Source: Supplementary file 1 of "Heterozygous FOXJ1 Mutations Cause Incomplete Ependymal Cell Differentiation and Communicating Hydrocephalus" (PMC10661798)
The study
The authors study FOXJ1, a transcription factor governing the development of cells with many motile cilia, in relation to hydrocephalus. They compare wild-type mice with mice in which one Foxj1 copy is disrupted by a CreERT2::GFP insertion, looking at the ciliated ependymal cells that line the brain ventricles.

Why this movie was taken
It is one of two movies of fluid flow in ex vivo brain slices. A freshly harvested brain was cut coronally through the lateral ventricle into a 1 mm slice, glued to a dish and submerged in PBS (pH 7.4). About 0.3 µl of diluted fluorescent microspheres was put into the ventricle lumen and filmed by video microscopy. The bright dots are taken to be the microspheres, which act as flow tracers. The image is greyscale, a single panel, with no labels, clock or scale bar. The genotype is not given; from file order this is probably the wild-type slice, but that is unsure. Frame interval and scale are not stated.

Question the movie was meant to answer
Do the microspheres in the lateral ventricle move, and if so, in what directions and how alike are their paths?

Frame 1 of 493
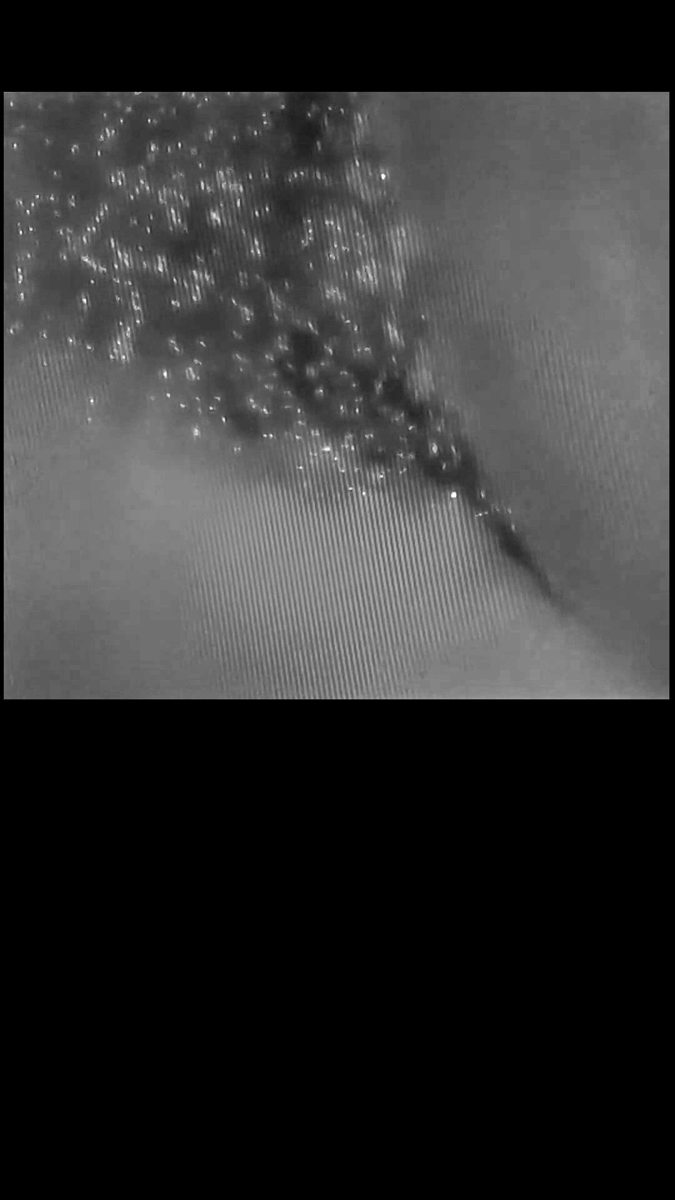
The lateral ventricle lies open here in a living slice, its dark, fluid-filled lumen narrowing to a slit where two banks of brain tissue converge. Ependymal cells line these walls, though neither they nor their cilia can be resolved. In healthy mature brain, each multiciliated ependymal cell carries a tuft of motile cilia, built under FOXJ1's transcriptional control and driven by axonemal dynein. When the tufts beat in coordination, with their direction aligned within and between cells, they propel a thin layer of cerebrospinal fluid along the wall. In this slice PBS replaces that fluid, and heartbeat, choroid plexus secretion and breathing no longer drive it, so sustained, wall-guided bead transport would point to ciliary beating. Drift from bead injection, convection or gravity must still be excluded; those should fade, or carry beads without regard to the wall.

At this moment the microspheres are already spread through the wide part of the lumen as many separate spots, with fewer in the narrowing slit and almost none over the tissue. Tracer therefore reaches both the open fluid and the neighbourhood of the walls. One frame cannot show whether the cilia are driving flow, and the doubled, striped spots are probably a video artefact, not displacement. The test is whether neighbouring beads now follow shared paths.

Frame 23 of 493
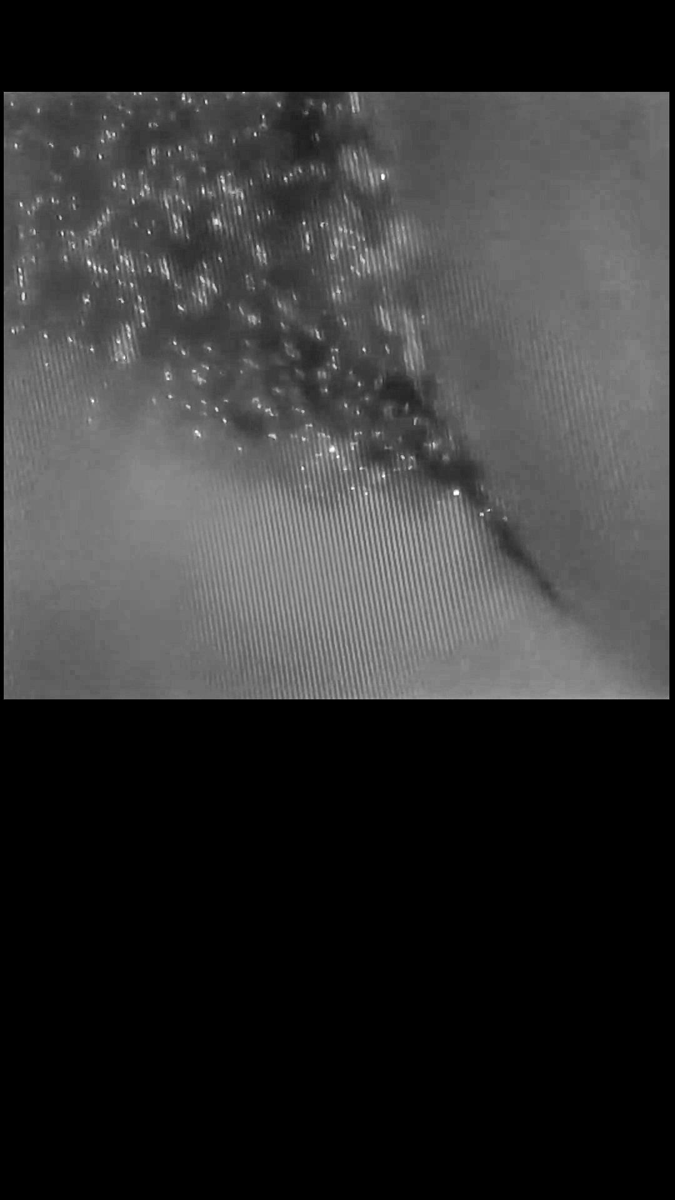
The ventricular fluid moves in two directions in one early update, at frame 3. In the open lumen, more than nine in ten of the beads that can be matched shift toward the slit. Beside the ependymal wall leading into the slit, the blurred bead pattern shifts the other way, away from the slit, by more than twice as much. A bright bead at that wall's edge and a fainter one nearer the slit hold their positions and have probably stuck to the tissue, so slice movement cannot explain these shifts. Faster fluid close to the ependyma is what beating cilia would produce. Single beads there are too blurred to follow, so the outflow rests on the pattern as a whole, and one step could mislead.

From about frame 5 on, the whole bead pattern stays the same. This is not evidence that the cilia stopped: free beads should still jitter or drift, and such a uniform hold with no coasting is more likely repeated video frames, or a very short true interval. Persistent ciliary transport would need the same directions to return in several further updates.

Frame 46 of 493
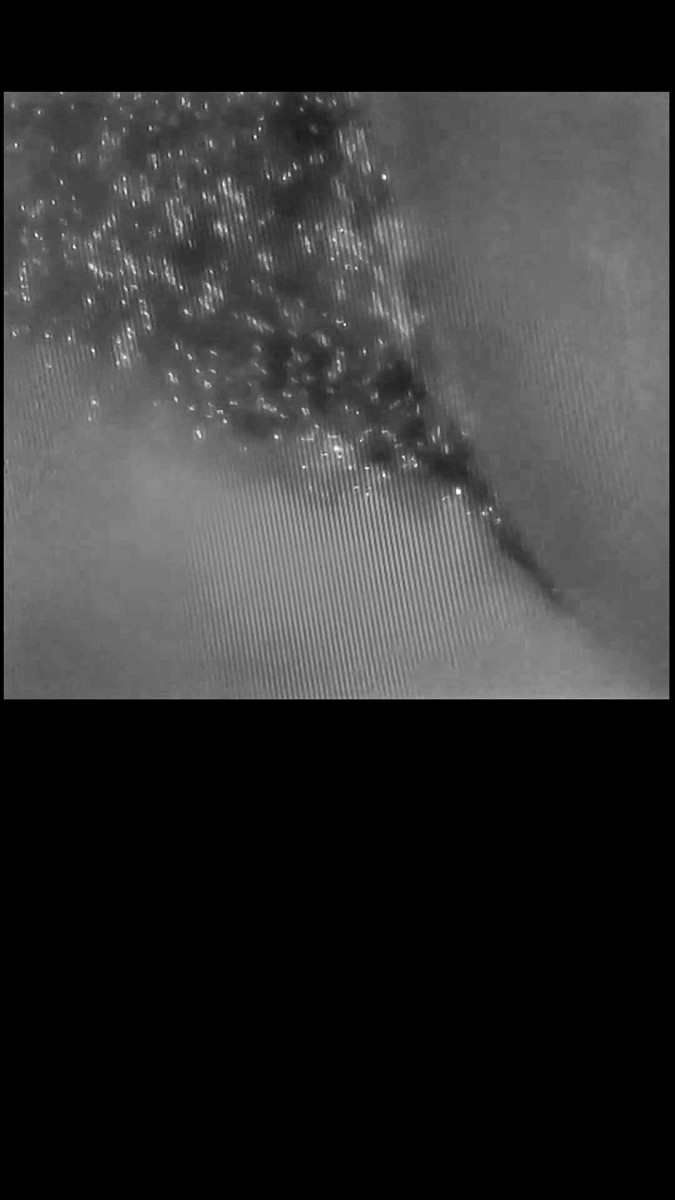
The ventricular fluid repeats its two opposing movements in one update, at frames 24 to 25. The blurred bead pattern beside the ependymal wall leading into the slit again shifts away from the slit, nearly twice as far as the open-lumen beads shift toward it, and almost every matched bead in the open lumen takes part. The spots stuck to that wall stay within a fraction of these steps, so the slice is not carrying the beads. A second step in the same directions strengthens the case for fast near-wall outflow, as beating cilia would produce, with a slower opposite stream in the lumen. Individual beads in the near-wall blur still cannot be matched.

After the update the pattern again holds until now. Step, hold, step supports repeated video frames; cilia would hardly start and stop fluid so abruptly. Most beads along the opposite wall near the slit also move toward it, a little over half as far as those in the open lumen, including a bright bead at the slit mouth. They are therefore slow tracers rather than beads fixed to tissue. A bead farther from the slit barely moves and has probably adhered.

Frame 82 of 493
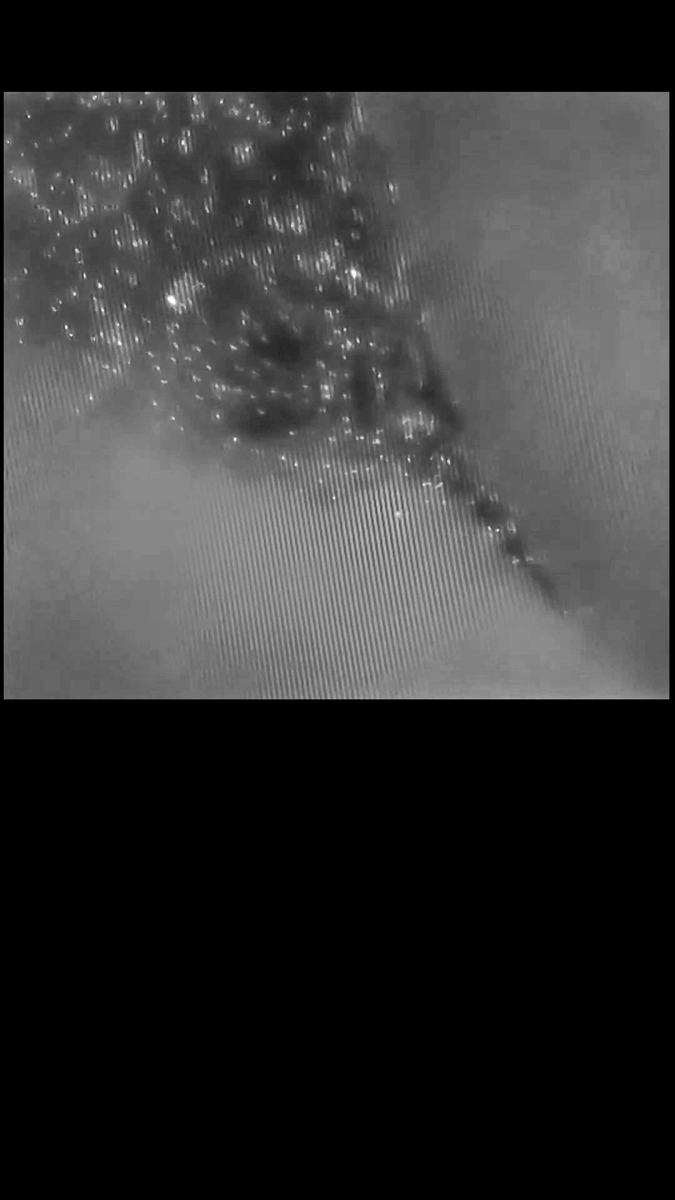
The fluid beside the ependymal wall leading into the slit now carries a tracer that can be followed. At frames 60 and 82 a compact bright bead or clump near this wall steps away from the slit, while a larger clump farther out in the lumen steps toward it, nearly as far. Most matched beads in the open lumen move with the larger clump. Nearer the wall, the blurred pattern moves outward about three times as far as either clump. The spot stuck to the wall near the slit stays in place, so the tissue cannot account for these opposing steps. They suggest recirculation: cilia probably push fluid along one wall, and the lumen returns it. Residual convection could also circulate.

At frame 53 the whole bead pattern is replaced in a single video frame, the wall-edge bead appears in a slightly different place, and beads appear deeper in the slit. The match between images falls to about half that of every other update. A cut or a long gap in the footage is likelier than a flow event, so bead positions cannot be compared across it.

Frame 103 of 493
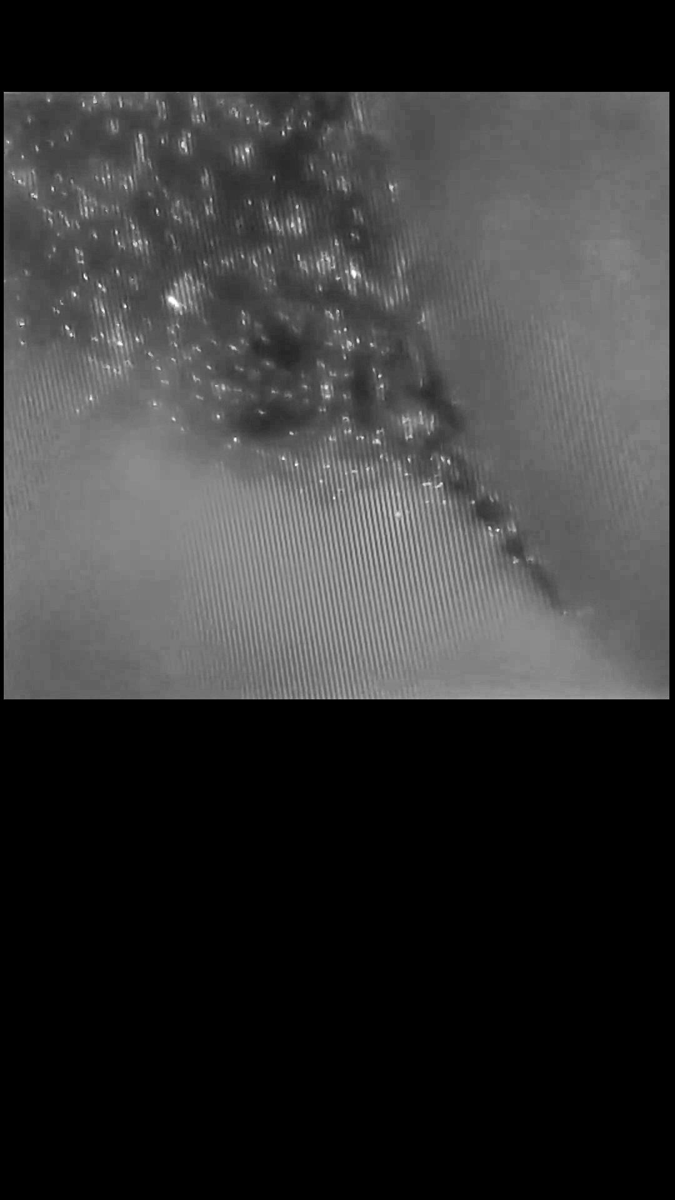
The ventricular fluid shows no real movement in this interval. The bead pattern is held from about frame 83 to frame 102, and the matched beads in the open lumen keep their places. At frame 103 a faint trace of the next image is mixed in, more strongly over the open lumen than beside the ependymal wall or in the slit. This draws the large bright clump out slightly toward the slit while the compact near-wall clump looks still.

The stretch agrees with the clump's earlier steps toward the slit but is not yet a step of its own. The difference between lumen and wall comes from how the video refreshes, so it says nothing about where the fluid is moving or whether the cilia along the wall have paused.

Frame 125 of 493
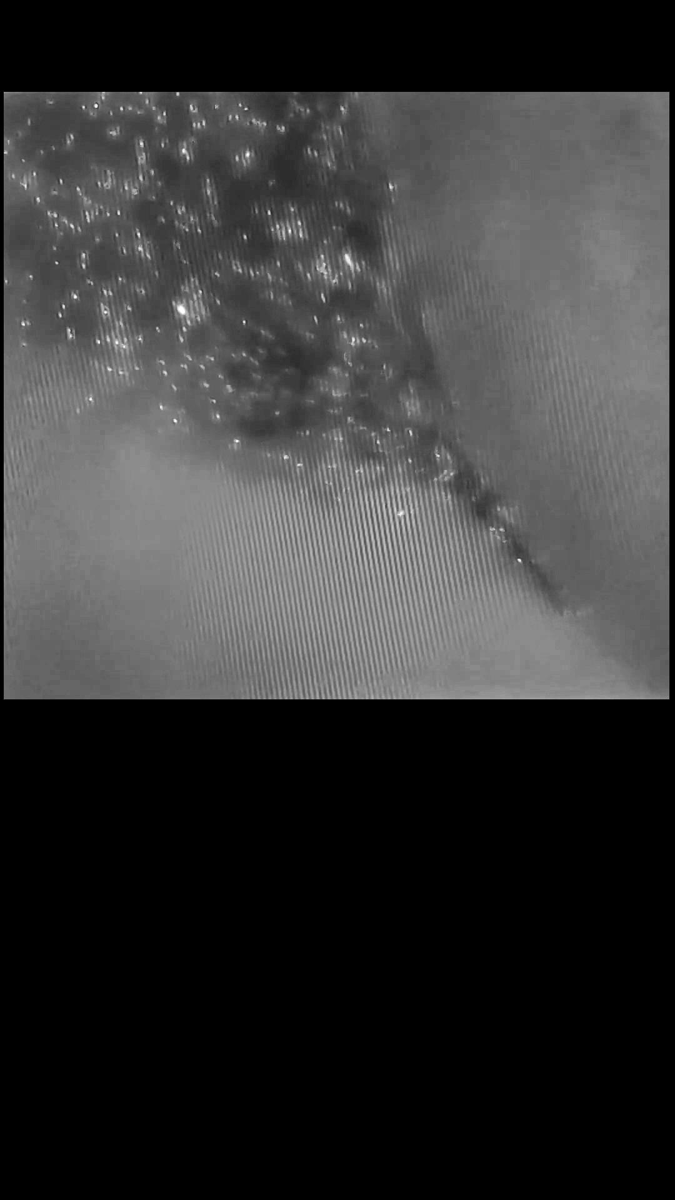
The ventricular fluid now shows two opposing streams. Beside the ependymal wall leading into the slit, the compact bright clump steps away from the slit twice, at frame 104 and again by frame 125. In the same two updates, the larger clump out in the lumen steps toward the slit by about the same distance, and roughly nine in ten of the matched open-lumen beads move with it. The blurred pattern closer to the wall shifts outward more than twice as far at frame 104. The bead stuck to that wall keeps its place, so slice movement cannot account for this.

Because both directions repeat those seen earlier, this strengthens the case for a persistent circulation rather than random drift. The outward movement grows toward the wall, as expected if the drive sits on the wall: ependymal cilia beating away from the slit probably push the near-wall fluid, and the lumen returns it. Residual convection could also circulate, and the cilia remain unresolved. At frame 125 the video has refreshed the lumen more fully than the slit, so the small shifts of beads near the slit understate their movement.

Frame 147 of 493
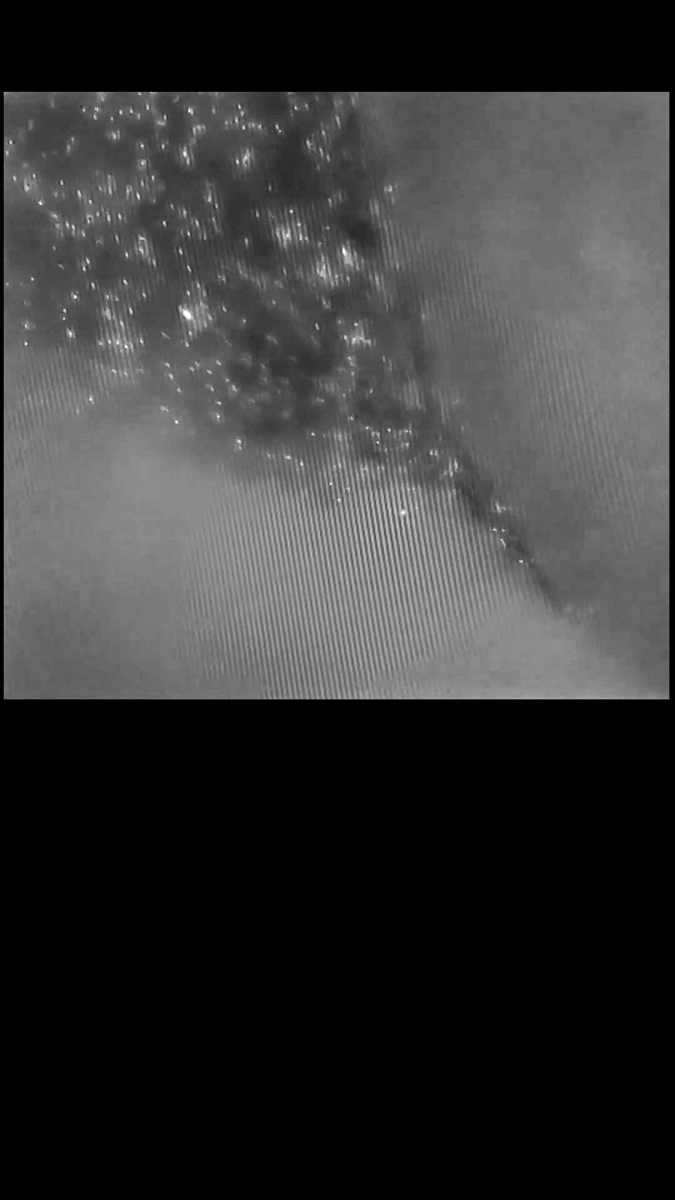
The ventricular fluid keeps its two opposing streams through one more update, which reaches frame 147 after a long hold. The compact clump beside the ependymal wall steps away from the slit again, while the larger lumen clump and about nine in ten of the matched mid-lumen beads step toward it. Completion of the previous update, just after frame 125, also leaves the blurred pattern against the wall farther out along it. A bright bead at the slit mouth moves only slightly, partly because the video has not finished refreshing there. It travels toward the slit, as the lumen beads do, while spots stuck to tissue stay in place.

The same opposition over several updates fits a steady drive, probably cilia beating away from the slit with return flow through the lumen. The lumen steps are about as long as before, whereas residual injection flow should weaken, although the true interval is unknown and convection remains possible.

Beads along the opposite wall move more slowly than those in the open lumen. Drag at a wall whose cilia drive little fluid at this depth would explain that; its cilia cannot be judged. Fainter mid-lumen beads look smeared because two images are blended.

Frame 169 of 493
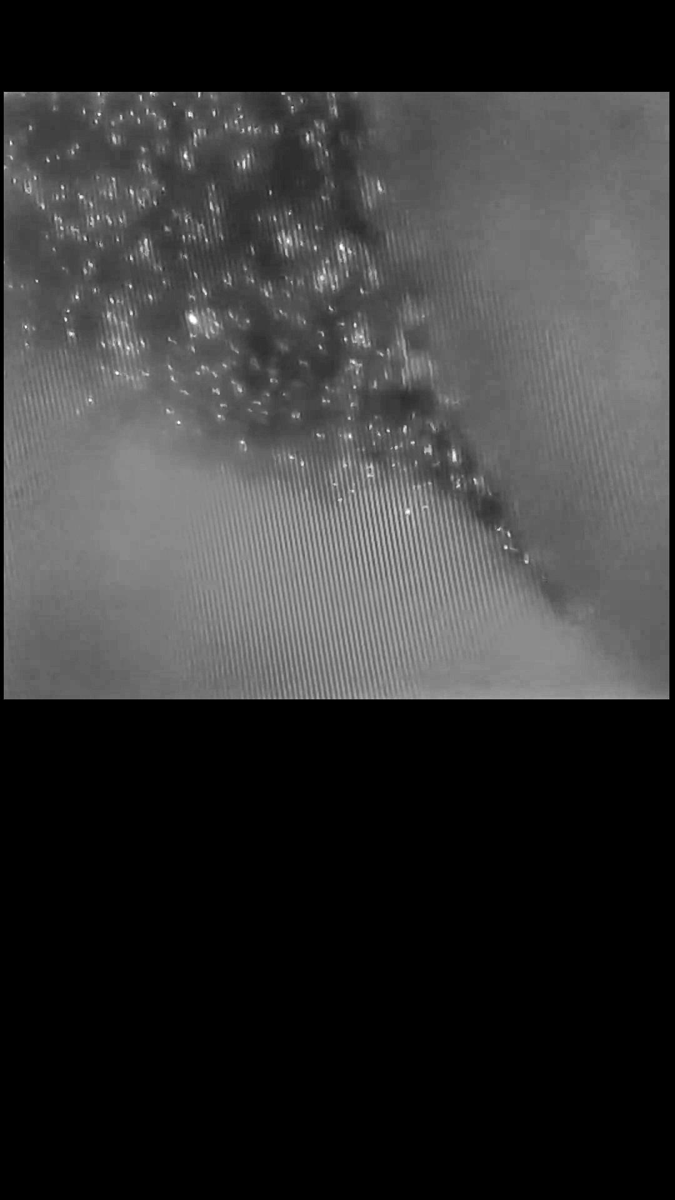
The ventricular fluid repeats its opposing flow in one complete update between frames 168 and 169, after a hold from about frame 151. The compact clump beside the ependymal wall again steps away from the slit, while the larger lumen clump and nearly all matched mid-lumen beads move toward it. The bead at the slit mouth advances toward the slit by less than half the lumen clump's step. It is a slow tracer at the margin of the opposite wall, since a spot stuck to the ependymal wall near the slit stays in place.

The bright bead at the ependymal wall's edge, which had been still, now shifts toward the lumen and away from the slit. Because the other stuck spot does not follow, this is probably the bead working loose or being dragged outward, or a second bead taking its place, rather than bending tissue.

Blurred clusters and dark gaps along the wall just above the slit move outward, nearly twice as far as the lumen beads move inward, which fits fast near-wall fluid driven by cilia. Convection remains possible.

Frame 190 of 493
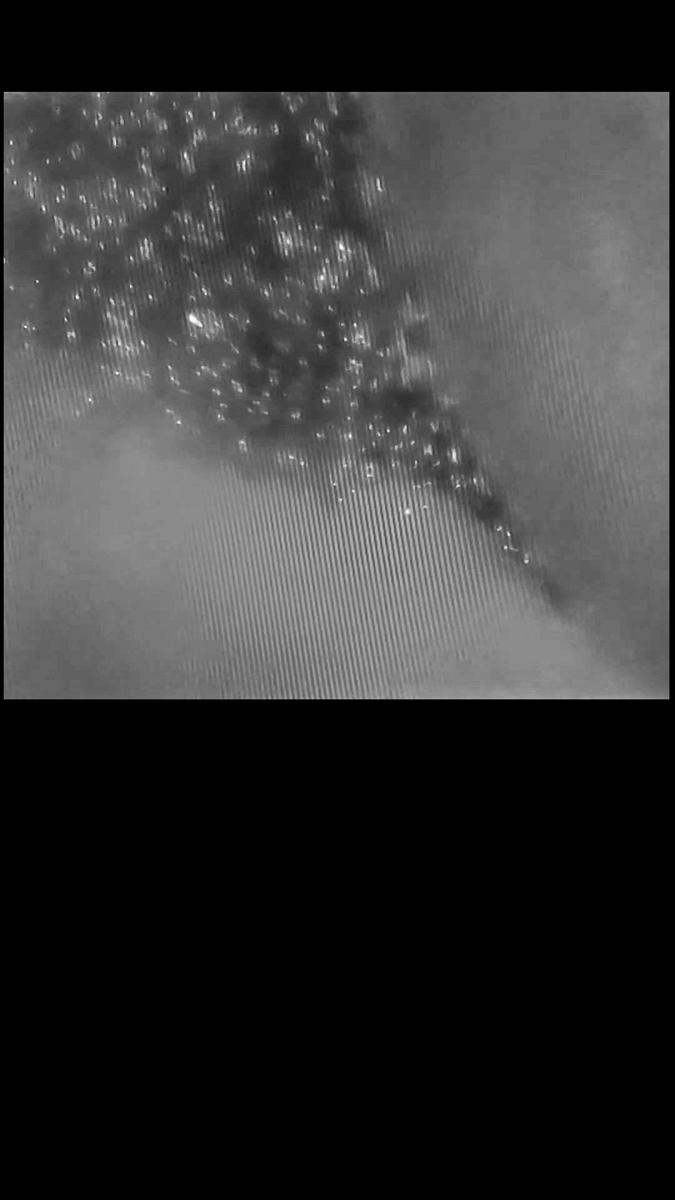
The ventricular fluid shows no new movement here. The bead pattern holds until about frame 189, and matched beads in the open lumen keep their places. By frame 190 the large lumen clump is drawn out slightly toward the slit, but only because a faint trace of the next image is mixed in, more strongly over the open lumen than elsewhere.

The compact clump beside the ependymal wall and the beads in the slit look still for the same reason, because little of the next image has yet reached their part of the picture. The pairing of a stretched lumen clump and a still near-wall clump, also seen at frame 103, is therefore a property of the video refresh. It neither supports nor weakens cilia-driven transport along the wall, and it does not mean that only the open-lumen fluid was moving.

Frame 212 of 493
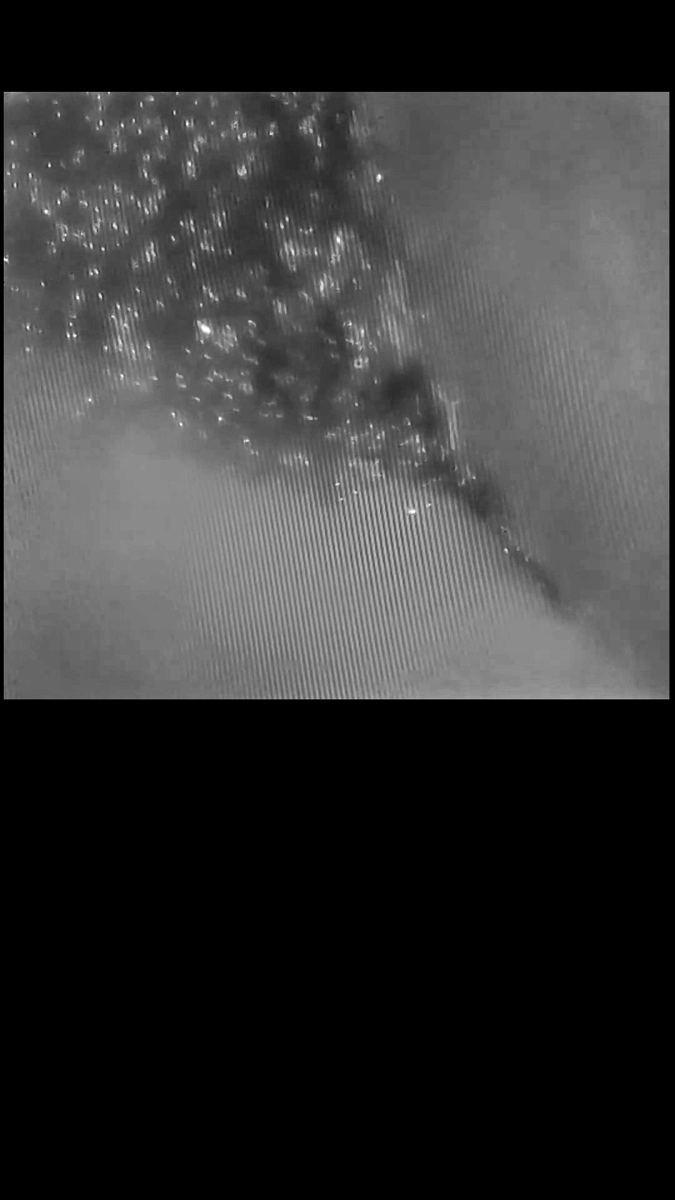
The ventricular fluid keeps its opposing flow through two more updates, one at frame 191 and one reaching frame 212. In both, the larger lumen clump steps toward the slit together with at least nine in ten of the matched mid-lumen beads. The compact clump beside the ependymal wall steps the other way, by less than in earlier updates. The bead at the slit mouth advances slowly toward the slit, and spots fixed to the tissue do not follow it.

The wall just above the slit again changes most. A blurred bead patch there moves and stretches away from the slit, and a new streak of beads appears behind it at the slit mouth. In the first update the pattern in this strip shifts outward about twice as far as the lumen beads move inward. The fluid close to the ependyma is therefore the fastest, as expected if cilia drive it, with slower return through the lumen. Single beads in the blur cannot be followed. Persistence argues against a brief injection jet. Steady convection is harder to exclude, although it would not by itself be expected to peak so close to a wall.

